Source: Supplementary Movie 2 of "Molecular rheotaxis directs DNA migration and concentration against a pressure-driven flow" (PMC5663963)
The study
The authors place the open end of a glass microcapillary filled with a saltier running buffer into a reservoir of dilute DNA in low-salt buffer. They test how pressure-driven flow, time and buffer ions affect where the DNA goes. No external electric field is applied and no cells are involved.

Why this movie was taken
It is the condition without applied flow, for comparison with movies in which pressure pushes buffer out of the capillary. It is a head-on view of the orifice of a capillary with a 10 µm inner diameter. The grey-level signal is fluorescence from PicoGreen, a dye that marks double-stranded DNA; the DNA is probably HindIII-digested lambda phage DNA, and the capillary buffer probably 100 mM Tris-HCl, as in a companion movie. Single panel, epifluorescence, 10× air objective. The methods state one image per second, with movies assembled at 10× speed; no clock or scale bar is printed.

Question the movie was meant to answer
Without applied flow, does the DNA fluorescence at and around the capillary orifice change over time, and if so, where and how?

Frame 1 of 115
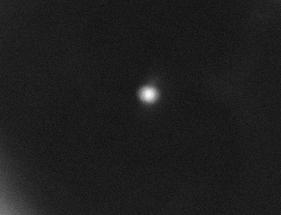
The system is double-stranded DNA, marked by PicoGreen, in dilute low-salt solution facing the mouth of a 10 µm glass capillary filled with saltier buffer. DNA is a polyanion, so ion gradients can move it even without an applied field. If the buffer is Tris-HCl, as is probable, chloride diffuses out of the capillary faster than the bulkier Tris cation. This leaves the lumen slightly positive relative to the reservoir, and the resulting diffusion potential should pull DNA toward the mouth (diffusiophoresis). The same field acts on the counterions of the negatively charged glass and may drive a weak outward flow along the wall; in salty dead-end channels such wall flow runs to the entrance and returns inward along the centre (PMC9933534). With no pressure-driven outflow to oppose entry or renew the salt gradient, the test is whether DNA gathers at the orifice, enters or disperses.

The bore already stands out as a compact, round signal about 10 µm across, brightest at its centre, with a faint extension on one side. This need not mean that DNA has been concentrated: in the companion flow movies the same bore-sized spot and faint haze are present before any bolus appears. It may be the bore's resting glow, from DNA or dye in or on the lumen or from light scattered there, and this end-on view cannot assign its depth. The glow at the field's edge is probably DNA solution beyond the rim of the dark glass end face.

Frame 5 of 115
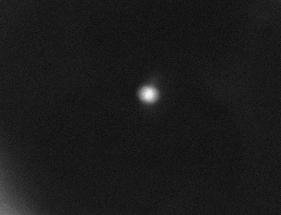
The DNA signal at the mouth holds essentially steady. Over four frame intervals, about 4 s if each movie frame is one recorded image, the PicoGreen spot stays compact and centred on the same point. Its slightly broader bright core is no larger than frame-to-frame variation, so neither net gain nor loss of DNA is resolved.

Small ions cross a 10 µm mouth in well under a second, so the local salt gradient has probably already settled into a slowly changing profile fed by the salty lumen. DNA fragments of several kilobases diffuse only a few micrometres in this time. The steady signal could therefore mean that inward diffusiophoresis is balanced by back-diffusion or outward wall flow, that little DNA is moving, or that most of the light is a resting glow of the bore that does not report DNA transport. DNA passing deeper into the lumen would also be hard to see end-on.

The faint one-sided extension keeps its direction, so it is not a brief burst of DNA; a tilted capillary or scatter at the glass face would explain it better than a weak stream, since the same extension appears in companion movies before a bolus forms.

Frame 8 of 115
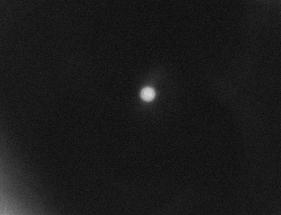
The spot at the mouth changes abruptly, but probably through a shift of focus or of the capillary rather than movement of DNA. Nothing happens until frame 6; then, within about 2 s at one recorded image per movie frame, the PicoGreen spot loses its soft skirt and bright central peak (about a tenth of its central brightness) and becomes a sharper, flat-topped disc. Its width at half brightness stays at about 10 µm, the bore diameter, before and after.

The light is redistributed rather than lost. As the core dims, the haze roughly 13 to 27 µm out becomes about twice as bright, and the total around the mouth stays the same to within about 2%. The spot also shifts by roughly half a micrometre, and the glow at the field's edge, about 100 µm away, brightens in the same frames. Fragments of several kilobases diffuse only a few micrometres in 2 s, so they could neither carry this light outward nor alter the distant glow. A small movement of the capillary tip or objective explains all these changes together. Loss of an external DNA cap, its entry into the lumen or its dispersal is not needed to explain them.

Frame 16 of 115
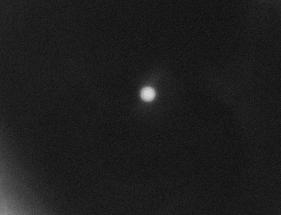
The DNA signal has settled: over about 8 s, at one recorded image per movie frame, PicoGreen keeps the same sharp disc at the mouth, with no brightness change beyond flicker and no new spread into the reservoir. Unconfined fragments of several kilobases would probably diffuse about half a bore width or more in this time and soften the edge. The stable outline therefore fits light that is bounded by the lumen wall, either from DNA held inside it or from a resting glow of the bore, although continuous inward drift of DNA could also maintain it.

Along the capillary axis, steady light could mean that DNA entry balances loss or deeper transport, or that little net movement occurs; this view cannot separate them. The faint one-sided haze also persists, without the progressive brightening expected if much DNA were being expelled and collecting there.

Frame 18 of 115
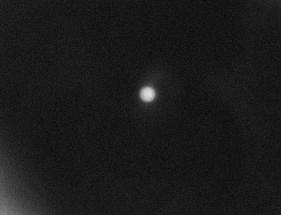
The DNA at the mouth stays in its settled state. Over about 2 s, at one recorded image per movie frame, the PicoGreen disc keeps its centre and brightness, and its marginally wider, softer rim is no larger than expected from flicker or slight defocus. No net gain or loss of DNA is resolved. So short an interval adds little evidence for confinement by the lumen wall, since free fragments of several kilobases would spread only a few micrometres.

The faint one-sided haze also persists without brightening, so there is still no sign of DNA being expelled and collecting outside. The diffuse glow at the field's edge weakens slightly while the disc does not. If that dimming is real, the glow is probably not tied to the DNA at the mouth, and a uniform drop in illumination would not explain it. It should not be read as DNA moving toward the capillary.

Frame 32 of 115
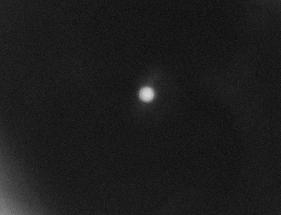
The DNA signal at the mouth remains in its settled state. Over about 14 s, at one recorded image per movie frame, the PicoGreen disc keeps its width, and its brightness rises and falls back by only a few percent, so no net accumulation or loss is resolved. Since the early change in the spot about 24 s have passed, long enough for free fragments of several kilobases to spread several micrometres, comparable to the bore radius. The unsoftened edge therefore strengthens the case for light bounded by the lumen wall or DNA continually drawn back by diffusiophoresis. Along the axis, DNA entry could still be balanced by deeper transport, or there could be little movement at all.

The haze beside the mouth does not brighten or extend, so visible expulsion of DNA remains unsupported. My calling it one-sided was too strict: a weaker haze also lies on the opposite side. Out-of-focus light from other depths along a slightly tilted bore, or scatter at the glass face, would probably explain this more simply than a single outward stream.

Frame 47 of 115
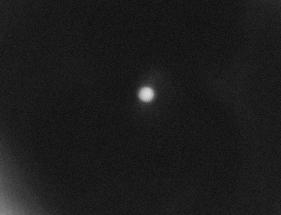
The DNA signal at the mouth remains in its settled state. Over about 15 s, at one recorded image per movie frame, the PicoGreen disc keeps its width, and its small changes in brightness and rim sharpness come and go without a trend. About 39 s after the early change in the spot, DNA is neither visibly piling up at the mouth nor spreading into the reservoir.

This persistence matters because the driving gradient should be relaxing inside the capillary. In that time small ions can diffuse a few hundred micrometres along the bore, so the salt step there has probably become shallower. Any inward diffusiophoresis would then weaken and extend deeper, where captured DNA adds little resolvable signal in this view. Steady light therefore does not show that transport has stopped. Nor does it reveal loss by bleaching, unless fresh DNA or dye is compensating. The faint haze on both sides neither brightens nor extends, so expulsion remains unsupported.

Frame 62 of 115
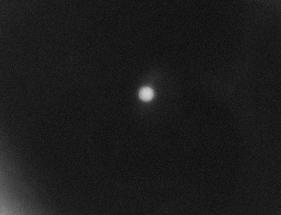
The DNA signal at the mouth keeps its settled shape but dims a little. Over about 15 s, at one recorded image per movie frame, the PicoGreen disc holds its width and, to within a fraction of a micrometre, its centre, while its brightness falls by about 5%, mostly from frame 54 on. That drop is more than frame-to-frame flicker but no larger than the slow rise and fall seen earlier, so slight focus drift is as likely as DNA loss. The faint haze on both sides does not extend, so there is still no sign of DNA being expelled.

The longer this lasts, the less it looks like an active trap at the orifice. If inward diffusiophoresis met an opposing outflow there, the meeting point should keep collecting DNA from the reservoir and brighten, unless supply were exhausted or bleaching offset the gain. The balance with wall outflow that I offered at frame 5 therefore fits less well. Without applied flow, DNA near the mouth is more probably either passing deeper into the lumen about as fast as it enters, or barely moving because the local salt gradient has weakened. This end-on view cannot tell these apart.

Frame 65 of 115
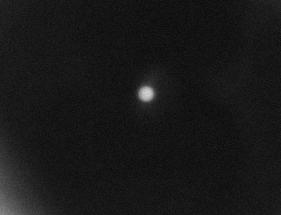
The DNA signal at the mouth stays in its settled state. Over about 3 s, at one recorded image per movie frame, the PicoGreen disc keeps its width and centre, but its brightness does not recover: above its surroundings it remains about 4 to 5% below the level before frame 54. The slight dimming is therefore a sustained small step rather than flicker, though still too small to show DNA loss. The faint haze on both sides does not extend, so expulsion remains unsupported.

The reservoir and the glow at the field's edge also look marginally darker. This should not be read as DNA being drained toward the capillary: fragments of several kilobases diffuse only a few micrometres in this time, and depletion by diffusiophoresis should start next to the orifice rather than appear across the whole field. A small shift in background light or camera level is more likely. So short an interval cannot separate continued passage into the lumen from near-standstill.

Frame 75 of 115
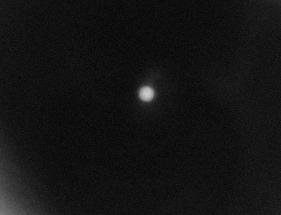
The DNA signal at the mouth stays in its settled state. Over about 10 s, at one recorded image per movie frame, the PicoGreen disc keeps its width and centre and stays at the slightly lowered brightness it reached by frame 62; what it loses in these frames the background loses too. No net gain or loss of DNA is resolved about 67 s after the early change in the spot. This remains compatible with either slow passage into the lumen or near-standstill.

The reservoir and the glow at the field's edge end slightly darker again. Because the change reaches regions far from the orifice, a shift in background light or some bleaching is more likely than DNA being drawn toward the capillary. The haze on one side of the mouth stands out a little more against this darker background, but it does not extend steadily outward, so it is not evidence that DNA is being expelled.

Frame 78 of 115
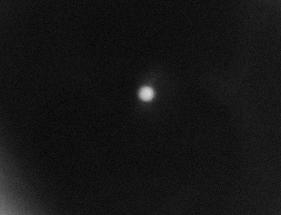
The DNA signal at the mouth stays in its settled state. Over about 3 s, at one recorded image per movie frame, the PicoGreen disc keeps its centre and width and brightens by about 3%, which ends the slightly dim spell that began after frame 54. Such small reversible swings do not resolve net gain or loss of DNA.

The reservoir also regains a little brightness, far from the orifice and more on one side of the field than the other. Fragments of several kilobases diffuse only a few micrometres in this time and could not refill regions that far away, so fluctuating background light is more likely. This weakens the bleaching I offered at frame 75, since bleached dye would not recover so quickly. The haze remains faint on both sides of the mouth and changes without moving steadily outward, so expulsion is still unsupported. Slow passage into the lumen and near-standstill remain unseparated.

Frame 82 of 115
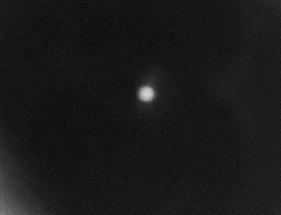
The DNA signal at the mouth stays in its settled state. Over about 4 s, at one recorded image per movie frame, the PicoGreen disc keeps its centre, width and brightness within flicker, so the mouth shows no resolved net gain or loss of DNA about 74 s after the early change in the spot.

The reservoir ends very slightly brighter, including far from the orifice. DNA escaping from the capillary should brighten the fluid beside the mouth first, and fragments of several kilobases could not cross the field in this time, so a fluctuation in illumination or camera level is more likely. The haze on both sides of the mouth varies slightly without advancing outward, which still gives no support for expulsion. The steady disc fits both slow passage into the lumen and near-standstill, but it does not tell us how likely each is.

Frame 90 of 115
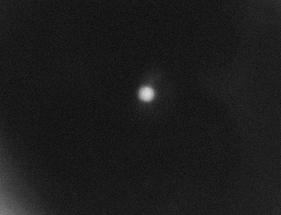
The DNA signal at the mouth stays in its settled state. Over about 8 s, at one recorded image per movie frame, the PicoGreen disc keeps its centre, width and brightness within flicker, and the faint haze on both sides does not advance outward. The slight brightening of the reservoir is again field-wide, so it is more likely illumination or camera level than released DNA.

About 82 s have passed since the early change in the spot, long enough for free fragments of several kilobases to diffuse roughly a bore width or more. The lumen wall could keep the outline sharp, but it cannot stop DNA escaping through the open end, a distinction my earlier notes underplayed. The lack of lasting dimming could mean that weak inward diffusiophoresis retains or resupplies DNA, that a deep DNA column hides slow loss at the mouth, or that the disc is mostly a resting glow of the bore. The last gains weight from a companion movie in which the same disc persists, little dimmed, while strong pressure drives buffer out of the bore.

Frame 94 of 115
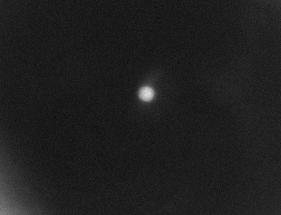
The DNA signal at the mouth stays in its settled state. Over about 4 s, at one recorded image per movie frame, the PicoGreen disc keeps its centre, width and brightness within flicker, so no net gain or loss of DNA is resolved. The haze on both sides varies slightly but does not advance outward, and expulsion remains unsupported.

DNA stuck to the glass is another possible source, since it would neither escape nor need resupply, and would also survive the outflow in the companion movie. DNA coating only the rim should look like a ring, whereas the disc stays bright across its centre; out-of-focus light from DNA or dye on the wall deeper in the bore could fill the ring in. The bright centre therefore does not show that free DNA fills the lumen.

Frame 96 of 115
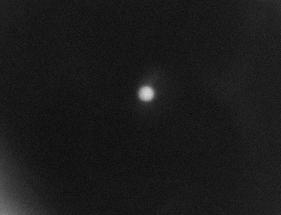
The DNA signal at the mouth stays in its settled state. Over about 2 s, at one recorded image per movie frame, the PicoGreen disc keeps its centre, width and, relative to its surroundings, its brightness within flicker, so no net gain or loss of DNA is resolved. The faint haze on both sides does not advance outward, leaving expulsion unsupported.

The reservoir darkens slightly in the last frame, far from the orifice as well as near it. Fragments of several kilobases diffuse only a few micrometres in this time, so this is not DNA being drained toward the capillary. A proportional drop in illumination would have dimmed the disc by a much larger amount than the few percent it loses, so a shift in background or camera level is more likely; my notes at frames 78 to 90 gave illumination too much weight for such swings. So short an interval adds nothing on what sustains the disc.

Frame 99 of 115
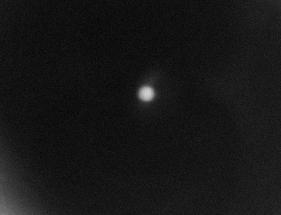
The DNA signal at the mouth stays in its settled state. Over about 3 s, at one recorded image per movie frame, the PicoGreen disc keeps its centre, width and brightness within flicker, so no net gain or loss of DNA is resolved about 91 s after the early change in the spot.

The reservoir darkens further, step by step and across the whole field, while the disc hardly does. Diffusiophoretic depletion should begin beside the orifice, and fragments of several kilobases move only a few micrometres in this time, so a falling background or camera level remains the likelier cause. The haze on both sides of the mouth looks slightly clearer mainly because its surroundings are darker; it does not advance outward, so expulsion is still unsupported. The interval is too short to say what sustains the disc.

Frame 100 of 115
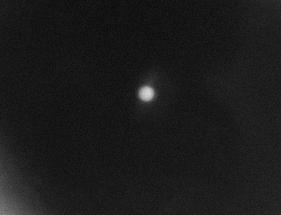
The DNA signal at the mouth stays in its settled state. Over one frame, about 1 s if each movie frame is one recorded image, the PicoGreen disc keeps its centre, width and brightness within flicker, and the faint haze on both sides does not advance outward, so neither DNA gain nor expulsion is resolved.

The reservoir regains brightness across the field, including far from the orifice. Fragments of several kilobases diffuse only a micrometre or two in this time, so DNA cannot have left and refilled the reservoir; a fluctuating background or camera level is the likelier cause. The stepwise darkening I described at frame 99 was therefore a passing swing, not the start of a lasting decline. One second adds nothing on what sustains the disc.

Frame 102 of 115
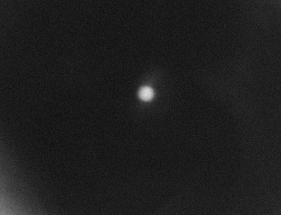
The DNA signal at the mouth stays in its settled state. Over two frames, about 2 s at one recorded image per movie frame, the PicoGreen disc keeps its width and brightness within flicker. Its centre shifts by about 0.3 µm, only a small fraction of the bore. That is no more than slight capillary or focus drift would give, so neither DNA spreading past the wall nor net gain or loss is resolved.

The faint haze on both sides of the mouth does not advance outward, leaving expulsion unsupported. The reservoir goes on brightening, almost as much as it did at frame 100 and including far from the orifice. This completes its recovery from the dark swing and again fits a fluctuating background or camera level rather than released DNA, which would brighten the fluid beside the mouth first. So short an interval adds nothing on what sustains the disc.

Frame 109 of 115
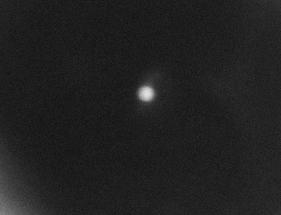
The DNA signal at the mouth stays in its settled state. Over about 7 s, at one recorded image per movie frame, the PicoGreen disc keeps its centre and width, its brightness rises by no more than its earlier slow swings, and the faint haze on both sides does not advance outward. About 101 s after the early change in the spot, the mouth therefore still shows neither progressive DNA accumulation nor visible expulsion without applied flow. What sustains the disc remains unresolved.

The reservoir brightens very slightly across the field, too widely for released fragments to have diffused there in this time. The glow at the field's edge rises marginally with it, so a small common shift in background or camera level still explains the change, and it should not be read as DNA moving to or from the capillary.

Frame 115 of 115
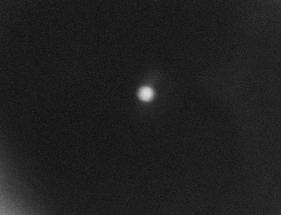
The DNA signal at the mouth stays in its settled state to the end of the movie. Over about 6 s, at one recorded image per movie frame, the PicoGreen disc keeps its centre, width and brightness within flicker, and the faint haze on both sides wavers without advancing outward.

Without applied flow, then, the only abrupt change at the orifice was the early one, best explained by a shift of focus or capillary. In the roughly 107 s since, DNA has neither built up progressively at the mouth nor visibly spread into the reservoir; the disc ends as bright as just after that change, having swung by only about 5% either way. Its centre was brighter before the early change, so detector saturation is unlikely to be hiding a gain. This argues against continued trapping at the orifice: a relaxing salt gradient with no outflow to renew it probably gathers too little DNA to see. The disc itself may be mostly a resting glow of the bore, as in the companion movies. Whether some DNA still enters the lumen would need a side view along the bore.

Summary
Double-stranded DNA, marked by PicoGreen, faces the mouth of a capillary holding saltier buffer. Salt leaving the capillary should set up a diffusion potential: if the buffer is Tris-HCl, as is probable, chloride outruns Tris and leaves the lumen slightly positive, drawing the DNA polyanion inward (diffusiophoresis). Flow along the charged glass could oppose this near the wall; in salty dead-end channels it runs to the entrance and returns along the centre (PMC9933534). The movie shows neither ions nor flow, so this mechanism is inferred.

At one recorded image per frame, the movie lasts about 114 s. A bore-sized bright spot is present from frame 1. Between frames 6 and 8 (about 2 s) it changes from soft-edged with a bright centre to a sharp, flat-topped disc. Its width at half brightness stays at about 10 µm and the total light around the mouth is unchanged to within about 2%, which points to a shift of focus or capillary, not DNA movement. For the next 107 s or so the disc keeps its width, its brightness wanders by about 5% either way without a trend, and DNA neither builds up nor visibly spreads.

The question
Answered for visible accumulation: without applied flow, no DNA bolus grows at or around the orifice. The one abrupt change, between frames 6 and 8, moves light from the core into the surrounding haze while the glow at the field's edge, about 100 µm away, brightens too; diffusing DNA could not do this. From frame 8 to frame 115, as frames 32, 78, 96 and 115 show, the disc is steady and the haze does not advance. Background swings reach far from the mouth, are mostly reversible and do not start at the orifice; one side of the field ends a little brighter than the other. The companion movies show that growth would have been seen: at 60 psi a bolus spreads far beyond the same bore-sized disc, to nearly 60 µm across, and at 120 and 240 psi it forms a ring. This movie cannot show whether a little DNA entered the capillary.

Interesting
First, the disc is probably not the concentrated DNA itself. It is present in the companion movies before any bolus, and at 240 psi it persists almost unchanged while buffer is driven out of the bore, which should flush free DNA away. DNA or dye stuck to the wall, dye in the running buffer or scattered light could explain it; my confidence is moderate. Imaging the capillary with DNA or dye left out in turn would test this.

Second, flow that pushes outward helps DNA gather, whereas no flow gives no bolus. A likely reason is that outflow keeps supplying salt and so holds a steep gradient outside the mouth, where DNA drifting in meets the outflow and stalls; without flow the gradient relaxes into the bore. The contrast is clear, the cause is inferred. Equal-salt buffers, and salts whose two ions diffuse equally fast, would test it.

Third, the disc shows no progressive dimming over 107 s. The exposure may be too gentle to bleach, or fresh dye may replace bleached molecules. I am confident of the steadiness but not of exchange. Varying exposure, and photobleaching recovery at the mouth, would test it.

